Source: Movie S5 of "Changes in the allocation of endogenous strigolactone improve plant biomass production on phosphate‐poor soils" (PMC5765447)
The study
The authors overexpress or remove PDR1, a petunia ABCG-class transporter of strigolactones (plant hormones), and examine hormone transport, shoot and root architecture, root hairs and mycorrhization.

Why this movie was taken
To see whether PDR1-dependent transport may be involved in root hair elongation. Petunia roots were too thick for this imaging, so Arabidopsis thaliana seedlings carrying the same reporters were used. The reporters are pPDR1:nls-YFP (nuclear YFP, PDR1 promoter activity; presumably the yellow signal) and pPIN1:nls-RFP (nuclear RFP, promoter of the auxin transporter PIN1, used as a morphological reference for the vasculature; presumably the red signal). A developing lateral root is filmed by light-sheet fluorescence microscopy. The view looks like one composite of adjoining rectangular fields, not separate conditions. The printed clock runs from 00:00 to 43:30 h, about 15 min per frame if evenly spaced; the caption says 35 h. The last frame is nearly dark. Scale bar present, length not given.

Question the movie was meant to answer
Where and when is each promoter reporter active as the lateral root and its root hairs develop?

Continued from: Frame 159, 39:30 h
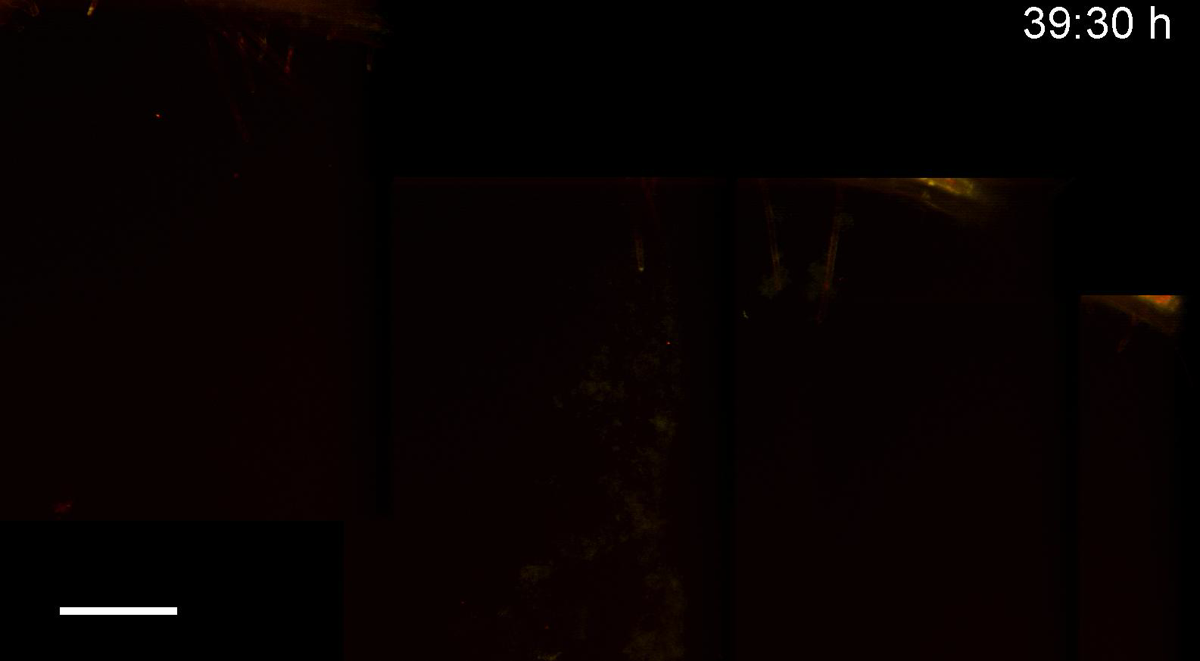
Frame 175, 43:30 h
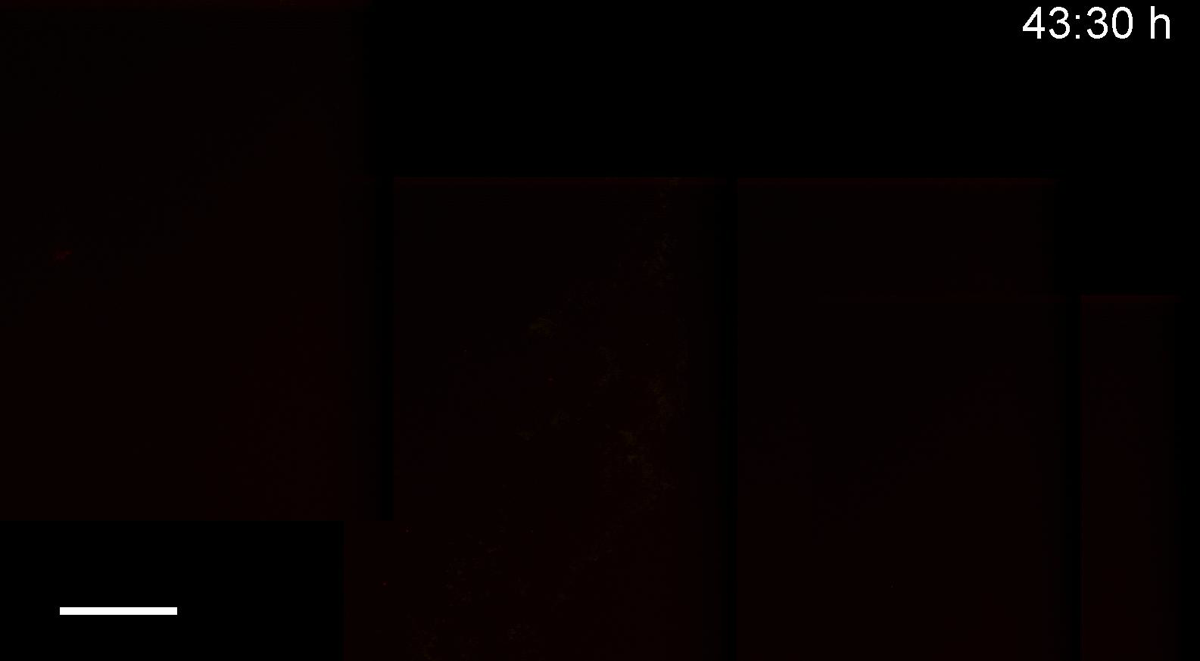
The seedling has now left the imaged volume, so the loss of both reporters shows neither promoter shut-off nor cell death. The last lateral root tissue, still positive for pPDR1, is almost gone by 40:15 h. Two hairs follow, only their particle-coated ends remaining at 40:45 h and a trace at 41:30 h. Hair ends and nearby particles shift together by about one scale-bar length over those two hours, so the hairs are carried out, not retracting. The particles keep drifting afterwards and stay detectable while dimming; weaker detection alone therefore cannot explain the root's disappearance.

The biological evidence ends with the earlier frames: pPIN1 marks the meristem and core, whereas pPDR1 switches on as cells around that core finish elongating, and appears in growing hairs. Later reporter decline remains uncertain. This timing is compatible with a role for PDR1 in hair elongation, but promoter activity alone shows neither strigolactone transport nor a requirement for it.

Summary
The lateral root grows from a meristem at its tip; cells leaving it elongate, mature and form root hairs. The pPIN1 reporter fills the meristem and thins into a central core. The pPDR1 reporter is undetectable in the meristem and switches on further back, around that core. From 00:00 to 11:00 h root growth accelerates, the pPDR1 front follows the advancing tip, and early hairs grow until about 08:15 h. The tip then leaves the imaged volume, but the front keeps moving through resident tissue until 16:30 h, and only one short hair emerges there. Added fields at 20:15 h recover the intact meristem, with the front about three scale-bar lengths behind it. Until about 22:00 h the meristem is carried forward while cells near the front barely move, so activation probably accompanies or just follows exit from elongation. By 27:30 h the sheath reaches the visible end; the longest nearby hair has nearly stopped growing at about 27:00 h. Reporter signal later fades, most visibly after 29:45 h, for uncertain reasons. The seedling drifts slowly from about 27:00 h and faster from 34:30 h, leaving only particles by 43:30 h.

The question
The movie answers it partly. The promoter zones are clear: pPIN1 is active in the meristem and core, and pPDR1 in maturing tissue around the core, spreading tipward (00:00, 20:15 and 20:30–27:30 h). In petunia, by contrast, a pPDR1 reporter is active in the root tip and in hypodermal passage cells (PMC4875938), so the Arabidopsis pattern may not carry over. Some growing hairs also carry pPDR1 signal (03:45–08:15 and 22:00–27:00 h), which fits a role in elongation; strigolactone promotes hair elongation in other Arabidopsis work (PMC8988291). However, strong core-associated activity can precede visible hairs by hours (11:00–20:00 h), so it is not simply a hair programme. Exact tissue layers, hair-nucleus identity and the timing of switch-off remain unclear, because later dimming (28:30–34:30 h) mixes expression with detection. Promoter activity shows neither strigolactone transport nor whether hairs need PDR1.

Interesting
1. pPDR1 activity behaves like a pulse tied to cell age. At successive places along the root, signal peaks two to three hours after switch-on and then declines, so peak and decline travel tipward with the front. I am fairly confident of this for the first 20 h. After about 28:30 h tissue of all ages fades by similar shares, as bleaching or weaker detection would also do. A destabilised YFP, or roots of different ages imaged only once, would test this.

2. Activation near the core and hair outgrowth can separate: one hair appeared about two hours after the front had passed and most of that stretch stayed hairless, yet later the two nearly coincided. Elongation exit may trigger the first and a separate epidermal cue the second. Confidence is moderate, because faint hairs could be missed. Tissue-layer markers and hairless mutants such as *rhd6* would help.

3. Contents of hairs keep moving after growth stops. In one hair the pPDR1-positive spot, probably the nucleus, left the tip about 1.5 hours after arrest, retreated a quarter of a scale-bar length by 30:30 h and then edged back. In an older hair a pPIN1-channel spot reversed direction twice (31:30–35:00 h), but some hairs held two such spots at once, so not all are nuclei. Confidence is high for movement, lower for identity. A histone marker with latrunculin treatment would test both.

